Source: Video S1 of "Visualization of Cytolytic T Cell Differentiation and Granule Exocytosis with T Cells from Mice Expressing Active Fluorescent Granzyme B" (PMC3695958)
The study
The authors made knock-in mice whose granzyme B, a protease of cytolytic granules, is fused to red fluorescent tdTomato, and use their T cells to follow cytolytic function.

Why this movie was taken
It follows live cytolytic T cells (CTL) from homozygous knock-in mice with the OT1 receptor, placed with RMA-S mouse thymoma targets pulsed with the OVA peptide that OT1 recognises. Red: granzyme B-tdTomato in CTL. Fluo-4, in rainbow false colour (blue-green low, red higher): calcium in CTL. Cyan: calcein preloaded in targets; its loss is used as a sign of membrane damage. Green: TO-PRO-3, a non-permeant nucleic acid dye in the medium. Grey: brightfield. High Fluo-4 and granzyme B can both look red. Two panels lie side by side; how they differ is not stated. Confocal, recorded about every 12.5 s according to the paper; the printed clock runs 00:00 to 13:30, probably min:s. Scale bar 5 µm.

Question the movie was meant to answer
What happens to CTL calcium, granule position, target calcein and TO-PRO-3 signal when a CTL meets its target, and when and where?

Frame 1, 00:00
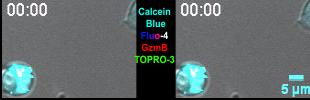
The system is a killer and its prey. An OT1 CTL patrols until its receptor recognises OVA peptide on MHC class I of an RMA-S thymoma cell. In CTL generally, receptor signalling releases stored calcium and opens plasma membrane channels. The centrosome swings toward the contact and granules travel along microtubules to the synapse, where calcium-dependent fusion releases perforin and granzymes. Perforin pores let granzyme B into the target cytosol, where it cleaves caspases and Bid to trigger apoptosis. This movie tests the order of these steps: Fluo-4 reports CTL calcium, granzyme B-tdTomato reports granule position, and falling calcein with TO-PRO-3 entry reports a breached target membrane.

For now the system is at rest before contact. One round target, about 11 µm across, holds strong calcein, so its esterases have trapped the dye and its membrane retains it; TO-PRO-3 is absent, which agrees. The dye-poor rounded area at its side may be an organelle or an overlapping neighbour. A second cell at the field's edge carries much fainter calcein, perhaps from weaker loading or focus, but also excludes TO-PRO-3. No cell shows clear Fluo-4 or granzyme B signal, so no CTL can yet be identified and this frame serves as the target's baseline.

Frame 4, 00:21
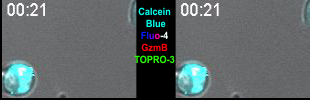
The target is still intact and unattacked: over these 21 s it keeps its bright calcein and round outline and excludes TO-PRO-3, so its membrane has not been breached. The dye-poor area at its side persists with only a slight change in outline, which fits a stable organelle or an overlapping cell better than dye leaking out.

The cell at the field's edge is more active. It has lost the pointed protrusion it had at the start, and its visible margin is now smoother and about 1 µm further back, while the rest of the field shifted by only about 0.2 µm. A change this fast suggests actin-driven protrusion and retraction, as in a crawling cell, although a focus shift could contribute. Its faint signal is equally strong in both panels, so it is weak calcein and the cell is probably another target rather than a CTL. No granzyme B signal and no calcium rise have appeared, so there is no CTL in view and no sign yet of antigen recognition.

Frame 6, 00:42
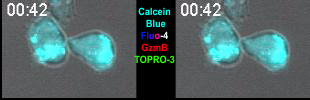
The targets remain intact and no killing has begun. Two calcein-loaded cells now touch at a narrow point, with part of a third beside them. All three exclude TO-PRO-3, and no cell shows granzyme B or a Fluo-4 rise. The contact is therefore probably between targets rather than an immunological synapse.

The previous round target cannot be matched to either cell. Everything in the earlier field has been replaced at once, and reaching this arrangement would take more than 10 µm of travel in 21 s, far faster than lymphoid cells crawl. The field has therefore almost certainly been moved, and these are probably different targets, so the earlier cell is not a baseline for them.

These cells are not simple spheres: one tapers to the contact point and the other is elongated, suggesting a deformable actin cortex and perhaps weak adhesion. Their calcein is concentrated toward one end, leaving a dimmer region that may be nucleus, organelles or thinner cytoplasm. Without TO-PRO-3 entry, this unevenness is not evidence of leakage.

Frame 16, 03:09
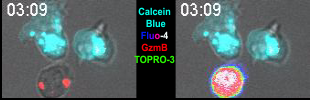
The CTL has found a target and its calcium has switched on. It entered about 01:24 with low Fluo-4, lay at the edge of the left-hand target by 01:45, and stayed near resting calcium until 02:48. By 03:09 Fluo-4 is high through most of the cell and at the top of its scale in the centre, about a fifth of its footprint, so the steep rise took 21 s or less. This abruptness fits OT1 receptor triggering: in T cells, IP3 releases stored calcium and store-operated Orai channels then sustain the rise.

The granules have not yet polarised. Granzyme B-tdTomato, read in the panel without Fluo-4, forms two clusters on opposite flanks, neither facing the target. Both flanks already held granules at 01:45; one cluster was out of view at 02:06 and 02:27, probably through focus or rotation of the cell. Calcium signalling therefore precedes granule delivery here.

The target keeps its calcein and excludes TO-PRO-3, so no membrane breach is detectable. The two targets have separated, consistent with only weak adhesion.

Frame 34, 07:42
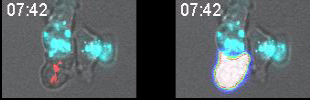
The CTL has turned a small contact into a broad immunological synapse while its calcium climbed further. It touched the target by 03:30, pushed a narrow tip onto it by 04:33, broadened this by 05:57, then cupped the target with raised edges by 07:00. In T cells, receptor- and LFA-1-driven actin assembly produces such spreading. Top-of-scale Fluo-4 dips briefly at 04:12, then spreads from about a fifth of the cell's footprint to over half by 07:00, consistent with continued Orai entry; saturation would now hide oscillations.

Granzyme B-tdTomato granules began to leave the flanks by 04:33, about 85 s after the calcium rise, and formed a central chain reaching toward the synapse by 06:18. Their total absence at 05:15 lasts one time point and is probably a missing channel. Some remain at the rear by 07:42, so polarisation is partial. In other OT1 CTL, centrosome polarisation starts on average 94 s after the first calcium flux (PMC8302442), so centrosome and microtubule transport probably drives it, but neither is visible, nor is granule fusion.

The target keeps bright calcein compartments and excludes TO-PRO-3. Calcein looks fainter between these compartments and in the neighbouring target's spread region, but redistribution, thinning or focus could explain this, so no breach is established.

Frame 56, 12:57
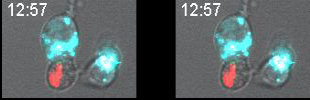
The CTL has gathered its granules along an axis to the synapse, and the target membrane may now be breached there. The granzyme B-tdTomato chain becomes one thick, elongated mass by 09:48, its tip near the contact and its bulk still deeper in the cell. Convergence along microtubules could explain this, but calcein areas in the target and its neighbour enlarge at the same moment, so a focus shift probably accounts for much of the apparent growth.

A trace of TO-PRO-3 at 11:12 becomes clear by 11:33 at the contact beside the granule tip, about 8 min after the calcium rise, and is fainter but still present at 12:57. It is visible without the Fluo-4 overlay, and suggests local dye entry through perforin pores, although granule fusion is not resolved. The target has rounded up but keeps bright calcein, mostly toward the CTL, so bulk leakage has not occurred.

Fluo-4 stays saturated through 12:36; its complete absence at 12:57 probably reflects a missing overlay, not calcium recovery. The CTL also extends a Fluo-4-positive protrusion toward the neighbouring target at 11:33–11:54, then draws it back, leaving a thin link at 12:57, with granules still directed at the first.

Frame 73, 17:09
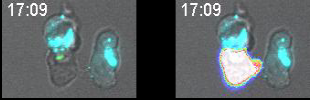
The CTL presses its granules against the synapse, and dye entry there persists. From 13:39 to 15:03 the granzyme B-tdTomato mass narrows into a neck ending at the TO-PRO-3 spot; from 15:45 to 16:48 it becomes smaller and its tip draws back from the contact. The whole granule signal vanishes at 14:00, 15:24, 16:27 and 17:09, yet was back 21 s after each of the first three, so these are display gaps in one channel rather than secretion. The gradual shrinkage in between could include secretion, but focus could do the same, so fusion remains unproven.

TO-PRO-3 fluctuates but stays at the contact, and is broader and brighter at 17:09. This strengthens the case for a local membrane lesion, probably perforin-made, though the dye's exact side of the synapse is unresolved. The target becomes more compact, with a dark bulge on one flank by 16:27, perhaps early blebbing. Its calcein merges into a crescent rather than disappearing, so bulk leakage is still not evident.

Fluo-4 is saturated again by 13:18, confirming that its earlier absence was a display gap. The CTL's link to the neighbouring target is lost by 14:21; its protrusion later re-extends, but that target excludes TO-PRO-3.

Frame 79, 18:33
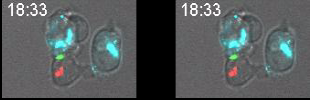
The first target is now blebbing, a sign that its attack has become injury. A clear bulge at its flank, faint at 18:12, is a large round bleb about half the cell's width by 18:33. The membrane has probably lifted off the actin cortex, through caspase-activated ROCK1 or perforin-driven swelling. The bleb lacks obvious calcein, and the calcein crescent has shrunk into separate clumps. Partial leakage is now plausible, though focus may contribute. TO-PRO-3 becomes brighter but remains confined to the contact, so the target nucleus is still unstained.

The CTL still holds a granzyme B-tdTomato cluster, present at every time point from 17:30, so much of its store has not been secreted. The cluster lies deeper than the 15:03 neck and is about a third of that area, perhaps because granules were released, retreated or left the focal plane.

Fluo-4 stays saturated through 18:12, then its overlay is missing. By then the CTL's contact has narrowed, while its protrusion bridges to the neighbouring target, which rounds up and still excludes TO-PRO-3.

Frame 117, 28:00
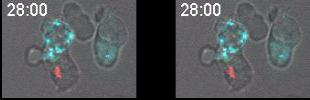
The first target is being dismantled without bulk membrane rupture, while the CTL stays attached and keeps signalling. The target's flank bleb becomes a two-lobed protrusion by 23:06, and a second bleb emerges beside the synapse, rounding out by 28:00 with target calcein at its base. The body shrinks slightly, and its calcein fragments into clumps around a dim centre, probably the nucleus. This resembles granzyme-triggered apoptosis, in which caspases activate ROCK1 and actomyosin contraction, though partial leakage is possible.

TO-PRO-3 stays at the contact, strongest near 22:45, and dwindles through 27:39 until it is barely visible at 28:00, never staining the nucleus. Resealed perforin pores could explain this, as could focus or dye bound to material in the cleft.

Fluo-4 remains saturated whenever displayed, to 27:39. Granzyme B-tdTomato granules remain a few micrometres behind the synapse; they vanish only at 24:51, 25:54 and 26:36, each time for one time point, which marks a missing channel rather than secretion.

The CTL's protrusion toward the neighbour shortens by 21:21, broadens again at 22:24 and is gone by 23:48. The neighbour's bright calcein compartment becomes diffuse and very dim by 23:48 and a clear bulge forms by 28:00, so it too may be injured or out of focus, although TO-PRO-3 remains excluded.

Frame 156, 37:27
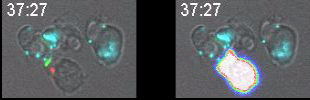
The first target is breaking into lobes while the CTL remains attached. The bleb beside the synapse changes shape repeatedly, then becomes a large round lobe by 33:15 with a calcein spot at its margin. By 37:27 the target is a cluster of rounded lobes, its calcein gathered mainly into one bright mass. This resembles late apoptotic blebbing, probably driven by caspases and actomyosin.

TO-PRO-3 is clear again at the contact by 29:03 and strongest at 36:45, weakening my pore-resealing suggestion; dye bound to material at the synapse fits its confinement better. From about 36:24 a second, much fainter TO-PRO-3 patch persists beside the main calcein mass, several micrometres from the synapse, so the dye is beginning to reach the target's interior and its barrier is failing more widely.

Fluo-4 remains saturated whenever displayed. The CTL's contact narrows to a pointed tip, where a small granzyme B-tdTomato cluster abuts the TO-PRO-3 spot; the smaller cluster could reflect secretion or focus.

The neighbour's bulge disappears by 29:24, its calcein brightens again and it later extends and withdraws a broad protrusion, so reversible shape change and focus now seem likelier than injury.

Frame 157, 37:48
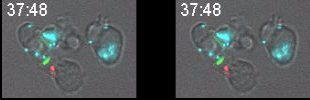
The killing contact is essentially unchanged over these 21 s, so the attack has reached a slow phase. The CTL keeps its compact granzyme B-tdTomato cluster at the tip facing the target, with a fainter granule signal just behind it. Some of its store therefore remains unreleased, and there is no resolved secretion event. The loss of Fluo-4 in a single step is again a missing overlay, so CTL calcium cannot be read here.

TO-PRO-3 persists as a short crescent at the contact, just ahead of the granules. It overlaps the edge of the CTL's Fluo-4 footprint at 37:27, so I still cannot assign it to the target's membrane, the cleft or the CTL's own tip. The faint patch deeper in the target, beside its calcein mass, is a little larger, so slow dye entry probably continues. The calcein mass and peripheral spots are retained, so the lobes are still partly sealed, as expected in apoptosis before secondary lysis.

The neighbour keeps its calcein and excludes TO-PRO-3, which supports its being uninjured.

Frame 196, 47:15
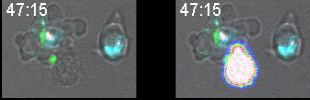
The first target has lost its membrane barrier deeper than the synapse, so its apoptosis is probably passing into secondary lysis. The faint TO-PRO-3 patch beside the main calcein mass is larger by 39:33, becomes a distinct band by 42:42 and persists. It probably marks exposed, perhaps condensed nuclear DNA. Most peripheral calcein spots disappear as the lobes spread, but one bright mass remains, so some compartments are still sealed.

The CTL keeps saturated Fluo-4 whenever displayed, yet reorganises: waisted at 39:12, rounded by 40:57, then pointed toward the target's body by 47:15. The original TO-PRO-3 spot now lies at its flank, favouring target material or the cleft over the CTL's tip. Its granzyme B-tdTomato cluster fades from 43:24 to a trace at 45:09 and is then undetected, through secretion, dispersal or focus. Red-channel signal overlaps the target's calcein from about 43:24. The unattacked neighbour's brightest calcein showed the same overlap until about 16:06, so autofluorescence or bleed-through explains this at least as well as transferred granzyme B.

The neighbour changes shape but retains calcein and excludes TO-PRO-3.

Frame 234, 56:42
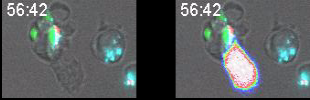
The first target is losing its membrane barrier in more places, so its apoptosis is moving further into secondary lysis. TO-PRO-3 brightens and broadens beside the calcein mass by 50:24. A second patch, faint in a flank lobe at 51:27, is clear from 52:09, probably marking separate nuclear or chromatin fragments. The spread lobes draw into a more compact body, yet bright calcein persists, so some compartments still hold dye.

The CTL rounds up, then by 54:57 elongates away from the target while its narrow end stays attached, perhaps starting to detach. Its Fluo-4 still reaches the top of its scale whenever displayed, so calcium has not visibly switched off. The original TO-PRO-3 contact spot fades and is undetected at 56:42, through dispersal or focus.

A small granzyme B-tdTomato cluster reappears near the contact at 51:48 and again at 55:39, so the earlier fading was not complete secretion. Red signal spreads at the target's calcein edge, but a newly arrived calcein-bright cell also shows some, which weakens the case for granzyme B transfer. The neighbour stays TO-PRO-3-negative.

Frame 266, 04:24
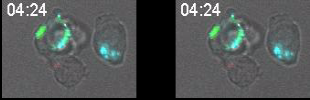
The CTL remains attached to its dying target and still signals, as the clock has passed the hour and about 8 min have elapsed. Its elongation away from the target reverses by 59:09 as it rounds up against it, so my suggestion of early detachment was wrong. Fluo-4 still reaches the top of its scale whenever displayed, to 04:03, though over a smaller and fluctuating share of the cell from 58:48, so antigen signalling probably continues, perhaps more weakly.

At 58:06–58:27 a compact granzyme B-tdTomato cluster and a small TO-PRO-3 spot are both back at the stretched contact, then leave view. A faint granule signal returns at 03:42 and 04:24 on the CTL's target-facing edge, so some granules remain unreleased.

The target's TO-PRO-3-positive region changes from a short band to a crescent around a dim, rounded area, while the flank patch persists. Chromatin condensed against the nuclear edge could produce this, as could chromatin and cytoplasm pushed aside by a vacuole. Calcein in the main mass weakens, consistent with further leakage, though focus may contribute. The red signal at its edge also fades, leaving granzyme B transfer unsupported.

The neighbour extends a tapered protrusion, then withdraws it into a broad cap by 03:21. It retains calcein and excludes TO-PRO-3, so it is still motile and apparently uninjured.

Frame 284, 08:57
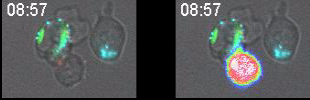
The CTL still engages its dying target and brings granules back into view near the contact, while the target loses more of its barrier. Granzyme B-tdTomato is undetected from 05:06 to 06:09, faint at 06:30, then a distinct cluster at 07:12 that lies at the contact by 08:15. Renewed polarisation could explain this, but so could focus; either way, the CTL still holds granules. Its pointed rear rounds up by 08:15. Fluo-4 stays high, but its top-level share of the cell falls by about half, most clearly at 08:36–08:57, possibly a modest calcium decline, although bleaching, dye loss or focus could do the same.

In the target, the crescent straightens into a band richer in TO-PRO-3 relative to calcein, consistent with further leakage. This reshaping weakens my suggestion of chromatin held against a fixed nuclear edge. The band's end also extends as a weak, diffuse TO-PRO-3 patch to the contact, most distinct at 07:12. A clear lobe on its flank expands from 06:30, probably swelling of poorly supported membrane.

The neighbour rounds up and extends a small knob by 08:57, but retains calcein and excludes TO-PRO-3.

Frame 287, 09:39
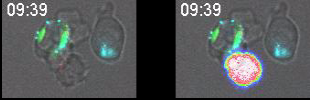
The CTL's calcium signal fluctuates but stays high, so it is still responding to its dying target more than an hour after the first Fluo-4 rise. At 09:39 top-of-scale Fluo-4 fills about a third of the cell, twice its share at 08:57, with the overlay missing in between. Renewed receptor triggering and Orai entry could explain this, but so could focus or cell thickness; one time point cannot establish a recovery, nor was the earlier drop a lasting decline.

The CTL also reshapes its contact. The narrow Fluo-4-positive extension toward the target's TO-PRO-3 band is gone by 09:39, while a small shoulder bulges beside the contact, suggesting local actin remodelling without detachment. The granzyme B-tdTomato cluster is compact at 08:57, larger and slightly deeper at 09:18, then a faint streak at 09:39. Granules therefore remain, but this is no evidence of secretion, because focus alone could produce such a change.

The target keeps its TO-PRO-3 band, flank patch and residual calcein, so its breakdown has no visible new step. The neighbour, its knob still extended, retains calcein and excludes TO-PRO-3.

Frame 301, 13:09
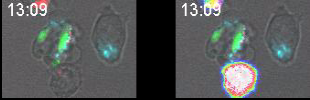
The CTL keeps its calcium high and its remaining granules near the synapse, where TO-PRO-3 is now compact and distinct. From 10:00 to 13:09 a TO-PRO-3 patch lies just ahead of the granzyme B-tdTomato cluster. Another perforin lesion is possible, but so is chromatin displaced from the leaking target. The granules are compact through 12:27 and faint at 13:09. They vanish at 11:24 and 12:48, but so does all other granzyme B signal in the field, so those are missing-channel frames, not secretion. Top-of-scale Fluo-4 shrinks at 10:00 and 12:27 and recovers each time, so calcium or focus fluctuates without a trend.

The target's TO-PRO-3 band thickens as its sharp peripheral calcein spots blur or disappear, consistent with further barrier loss, although the neighbour's calcein also dims, and a clear lobe beside the contact rounds up by 13:09.

A round, TO-PRO-3-filled cell passes at 10:42, showing what extensive permeabilisation looks like; the target is still only partly stained. Beside it is a probable second CTL, with granzyme B at 10:42 and Fluo-4 by 11:03. The neighbour withdraws its knob, briefly extends a side protrusion and remains TO-PRO-3-negative.

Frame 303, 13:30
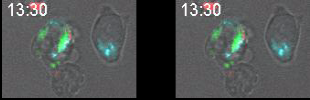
The CTL stays attached to its dying target at the end of the movie, with no decisive new step in these 21 s. Fluo-4 vanishes at once from this CTL and the probable second one, so a missing overlay is far likelier than two cells switching off calcium together. Faint granzyme B-tdTomato remains at the CTL's target-facing edge, so some granules are probably still unreleased.

TO-PRO-3 at the contact is slightly brighter and now resolves into two small spots, which could be leaked chromatin or dye at a new lesion. The target's main band persists while its flank patch looks paler, within the range of focus changes. Residual calcein shows that its breakdown is incomplete. The neighbour keeps its calcein and excludes TO-PRO-3.

Overall, the calcium rise came first, granules began turning to the target within about 1.5 min, local TO-PRO-3 followed about 8 min after the rise, blebbing about 7 min later, and deeper staining some 33 min after the rise. That order fits directed killing, though granule fusion was never resolved.

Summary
An OT1 CTL turns antigen recognition into directed killing: receptor signalling raises calcium, and granules converge on the synapse, where perforin should admit granzyme B. Clock times continue past the hour; the 21 s steps disagree with the paper's 12.5 s interval, so durations may be overestimated.

The CTL reached an intact target and its Fluo-4 rose steeply between 02:48 and 03:09, with granules still on its flanks, and climbed further until 07:00. The CTL spread into a broad contact by 07:00; its granules began turning to the target by 04:33, formed a chain toward it by 06:18 and narrowed to the contact by 15:03. TO-PRO-3 appeared locally at 11:12–11:33. The target blebbed from 18:12 and was lobed by 37:27. TO-PRO-3 deeper inside it was faint from about 36:24 and distinct by 42:42, with a second patch clear from 52:09, resembling apoptosis passing into secondary lysis. At 73:30 (printed 13:30) the CTL was still attached, with faint granzyme B, and the target kept some calcein.

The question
The movie answers this partly. Calcium is clearest: Fluo-4 rises within 21 s by 03:09, before granule convergence, and stays high whenever displayed, although saturation hides oscillations and its top-level area wanes and fluctuates after about 58:48. Granules visibly move from the flanks (03:09) to the target-facing half (04:33), a chain (06:18) and the contact (15:03), but their fusion is unresolved; most sudden disappearances are missing-channel frames. TO-PRO-3 starts at the contact about 8 min after the calcium rise and shows in the target's interior from about 36:24. Calcein gives the weakest answer: it clumps and fades without a datable loss, and the unattacked neighbour's calcein almost vanishes near 24 min and returns, as focus would cause.

In the companion movie of perforin-deficient CTL, Fluo-4 also rises at contact but no TO-PRO-3 appears in the next 8 min or so. Calcein nevertheless falls to about a third in the contacted target and in one uncontacted cell, so calcein fading alone does not report a breach. That recording barely covers the delay seen here, and each movie follows one pair, so perforin dependence is supported but not proved.

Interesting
First, TO-PRO-3 stays at the contact for roughly 25 min before deeper staining becomes apparent. It may mark a local membrane lesion, or dye bound to material in the cleft. I am confident of the confinement, but not of the side. Membrane markers, 3D imaging and longer perforin-deficient recordings could separate these.

Second, the CTL remains attached with high Fluo-4 and some granules for over an hour. CTL can end signalling by shedding activated receptors at the synapse (PMC7614748), so here the dying target may keep presenting peptide, or that shut-off may be slow. I am fairly sure of the persistence, but not of the cause. Blocking receptor–peptide–MHC or caspases after the calcium rise, with ratiometric calcium imaging, would test this.

Third, the neighbouring target survives apparent CTL protrusion contact (12:57, 18:33), excluding TO-PRO-3 throughout. Granules directed at the first target may spare it, its peptide or contact may be insufficient, or it may repair sublethal hits, as described for solid tumour cells (PMC8410835). My confidence in an explanation is low. Varying peptide dose on neighbouring targets while tracking CTL centrosome and granules would help.

